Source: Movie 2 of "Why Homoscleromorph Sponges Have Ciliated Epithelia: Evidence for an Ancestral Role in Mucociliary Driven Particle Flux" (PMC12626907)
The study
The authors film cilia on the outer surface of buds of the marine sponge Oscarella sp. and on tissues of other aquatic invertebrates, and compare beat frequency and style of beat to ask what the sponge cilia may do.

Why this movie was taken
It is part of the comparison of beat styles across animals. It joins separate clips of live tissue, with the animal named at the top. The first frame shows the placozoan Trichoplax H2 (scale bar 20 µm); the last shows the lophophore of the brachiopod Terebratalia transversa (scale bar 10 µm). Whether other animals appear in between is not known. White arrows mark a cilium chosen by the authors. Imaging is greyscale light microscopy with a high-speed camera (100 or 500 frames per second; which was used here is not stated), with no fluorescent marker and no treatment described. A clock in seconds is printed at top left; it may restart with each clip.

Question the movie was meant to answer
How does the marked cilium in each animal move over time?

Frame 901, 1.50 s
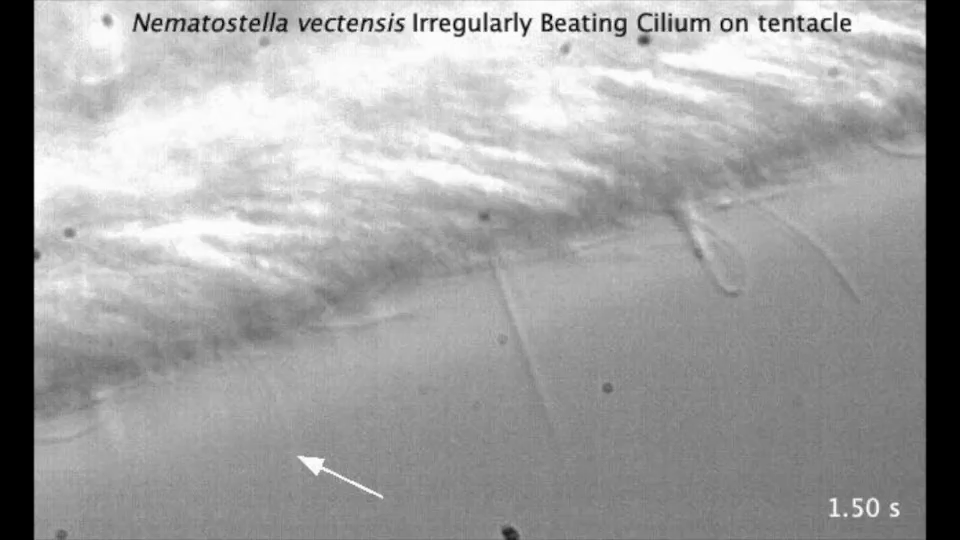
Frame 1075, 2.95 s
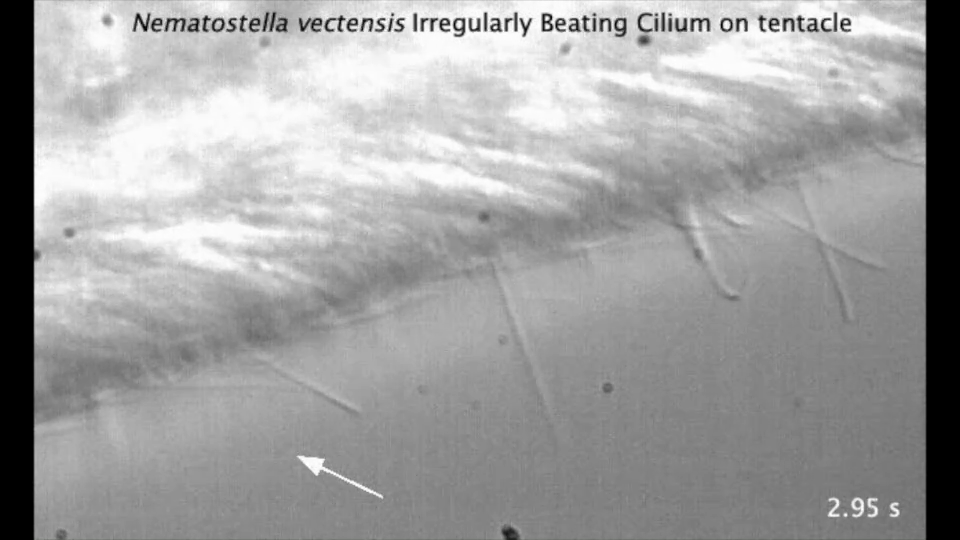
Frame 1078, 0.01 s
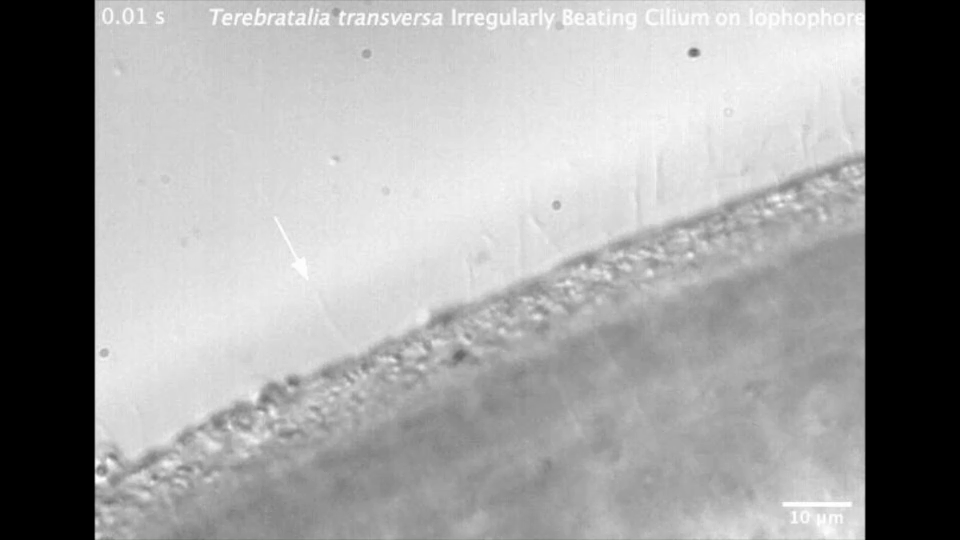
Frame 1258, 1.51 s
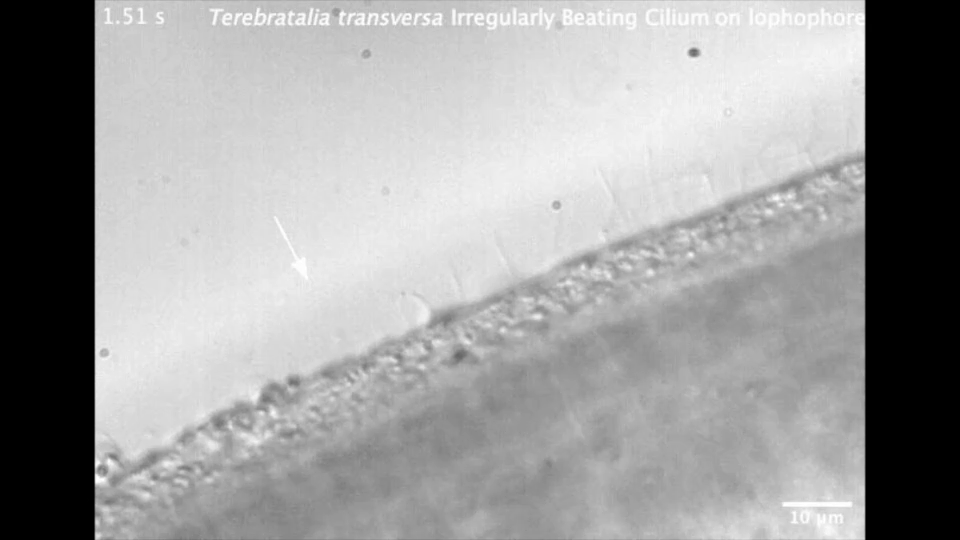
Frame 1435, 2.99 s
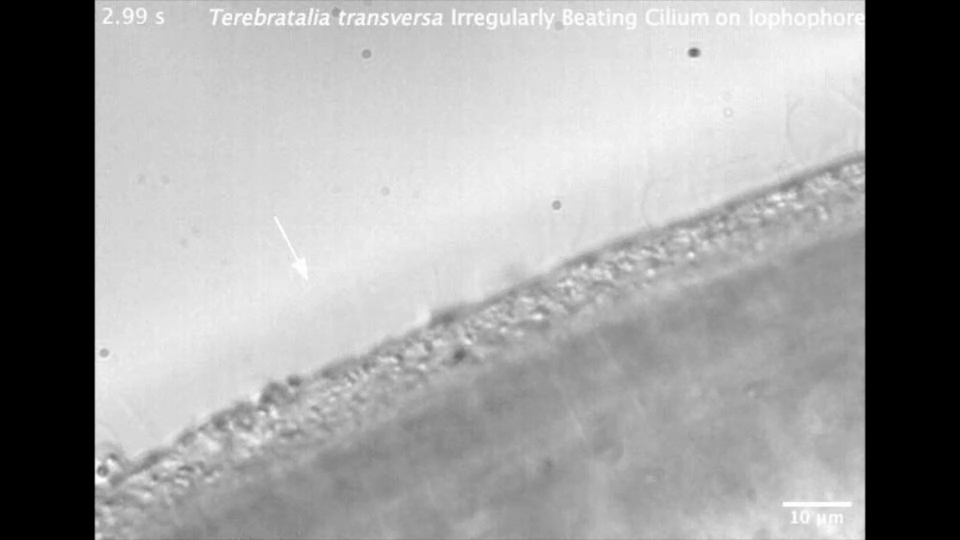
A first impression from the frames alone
The brachiopod's "irregular" cilium may run on a nearly regular rhythm of about 3 per second with hidden or missed cycles. The notes log upstream leans at about 0.58, 0.90, 1.24 and 1.55 s, so three successive gaps are 0.31 to 0.34 s. Extending that step predicts about 1.87, 2.19 and 2.50 s. At 1.87 s a particle obscures the site, at 2.19 s a flicker was logged, and at 2.50 s the lean returned. The early gap before 0.58 s could hide one further cycle. The cilium could be a fairly regular oscillator whose strokes sometimes leave the focal plane or are skipped, which differs from a truly irregular beat. The match is suggestive only, because a second shaft stands nearby and flickers are weak evidence.

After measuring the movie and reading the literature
Brachiopod cilium stutters; no steady hidden clock shown
At one spot on a brachiopod's feeding organ, filmed for three seconds, cilia hold nearly still for varying times and then vanish briefly; three gaps in a row are about a third of a second, but the other events, and a second cilium in the same place, do not show one steady rhythm.

A 3 s clip of one site, with two overlapping cilia, at every third frame, cannot prove or exclude a clock. A longer full-rate recording and a second focal plane were not available.

The first reader asked whether the brachiopod cilium's irregularity conceals a steady clock of about three beats per second, with some strokes out of sight. The raw timings hold in part. The shaft stands up again at about 0.59, 0.9, 1.22 and 1.54 s, so 3 of 3 gaps are alike. Shafts also appear near all three later forecasts, but only 1 of 3 leans upstream.

The clock fails where the view is clearest. From the first frame to about 0.3 s the shaft is in plain sight, leaning slowly downstream, then curling. The clock wants a fresh upstream lean at about 0.27 s; there is none. The next shaft rises at 0.39-0.41 s, only 0.18-0.19 s before the following one. Of the seven appearances that did not set the grid, three fall on it, about what chance gives (my arithmetic, a check list). Shuffling the visible and absent periods leaves 30 of 32 settings without excess power near 3 Hz. The two that pass are the strictest threshold for upstream shafts (p = 0.01 and below), and they count for the reader. So do tests on the selected leans, though these reuse the events that prompted the idea.

Two shafts stand together in three episodes, with bases no more than about 2 µm apart. Which shaft made which lean is untested, so the series cannot be assigned to one cilium.

What remains is simpler. In one scored list, 6 of 10 visible periods last at least 0.15 s and 7 of 9 complete absences last no more than 0.125 s; the counts shift with threshold. Six of ten visible periods end, by eye, in a curled, short or low shaft; four are unclear. I infer a variable hold followed by a stroke at about the usual rate: the authors' mean is 9.78 Hz. A quarter-second hold plus a normal beat gives 0.3 s without a slow oscillator. The cause of the hold is untested. Tissue drift and sharpness barely changed, so gross defocus is unlikely, but strokes leaving the plane cannot be excluded.

The paper already says some lophophore cilia stutter. Figure S1H has one cilium at 2 Hz and none at 3-5 Hz; Figures 3, 4 and 5 show no brachiopod. Neither other movie can test the rhythm. Correlated beat intervals are known in algal flagella (PMC7616081).

Verdict: three similar gaps are real; a hidden clock is not shown; the stutter is already described.

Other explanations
(a) Regular 3 Hz oscillator with hidden or skipped strokes (the reader's reading), about 13%. For: the reader's four leans fit T = 0.325 s (R = 0.99, scan p = 0.01), five with 2.50 s added fit T = 0.32 s (p = 0.00), eight hand-read re-erections fit T = 0.31 s (R = 0.75, p = 0.04); autocorrelation 0.20 at 0.30 s and a minor spectral bump at 3.3-3.7 Hz; upstream shaft at threshold 6 gives p = 0.01 and 0.00. The first three are optimistic because the idea and the test share events. Against: adding the other events gives R = 0.56, p = 0.08; stroke/loss times R = 0.48, p = 0.68; the hand-split list gives p = 0.41 for the band and 0.95 for the peak; 30 of 32 settings do not pass; no lean at about 0.27 s with the shaft in plain view.
(b) Two cilia in one spot making a false series or hiding a real one: a second shaft is shown in three episodes, but how single leans divide between them is untested. Likely contributor, about 60%, compatible with the best account.
(c) Focus or tissue movement: mean tissue drift was at most about 0.2 px and sharpness 16.1 to 15.8, so gross defocus is unlikely. Out-of-plane bending is untested. Visibility also falls along the nearby strip, from 0.69 at 1.4-1.6 s to 0.12 at 1.6-1.8 and 2.2-2.4 s, which leaves room for a shared cause.
(d) Aliasing of a fast beat, under 5%: shafts move gradually over successive 25 ms samples, and the paper's fastest lophophore rate, 14 Hz, is below the 20 Hz limit.

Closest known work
Nearest opened: PMC12626907 (source) - same animal, same stutter, the movie labelled irregular; differs in giving average rates only. Next: PMC7616081 (opened at selected passages) - interbeat intervals of Chlamydomonas flagella fluctuate, are correlated and recurrent; same question about hidden order in beat timing, but an alga, far longer series, and no long holds in the passages read. PMC3555703 (opened at selected passages) - ependymal beat shape and rate; no account of pauses there. Listing only: PMC3973360, phase slips of coupled flagella; PMC5531833, coordinated arrests in Platynereis larvae; PMC5612019, Trichoplax ciliary arrest during feeding pauses. No paper on pauses in adult brachiopod cilia was found. From memory only: work on rabbit tracheal cilia describes a rest phase that sets the rate; a check did not find it. What is left as new: only the hold and gap times at one site, and that two cilia share it.

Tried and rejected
Kymographs at 15 px above the surface were dominated by tissue jitter. The first Oscarella kymograph followed a wrong edge and ran over a clip cut; redone. The Oscarella pixel spectrum was dominated by slow change, so only its kymograph is used. The shuffle test first used one list with a hand-made split; it was rerun over 32 settings without the split, with two passing. The coordinated drop in visible shafts after 1.6 s was checked against drift and focus but not pursued.

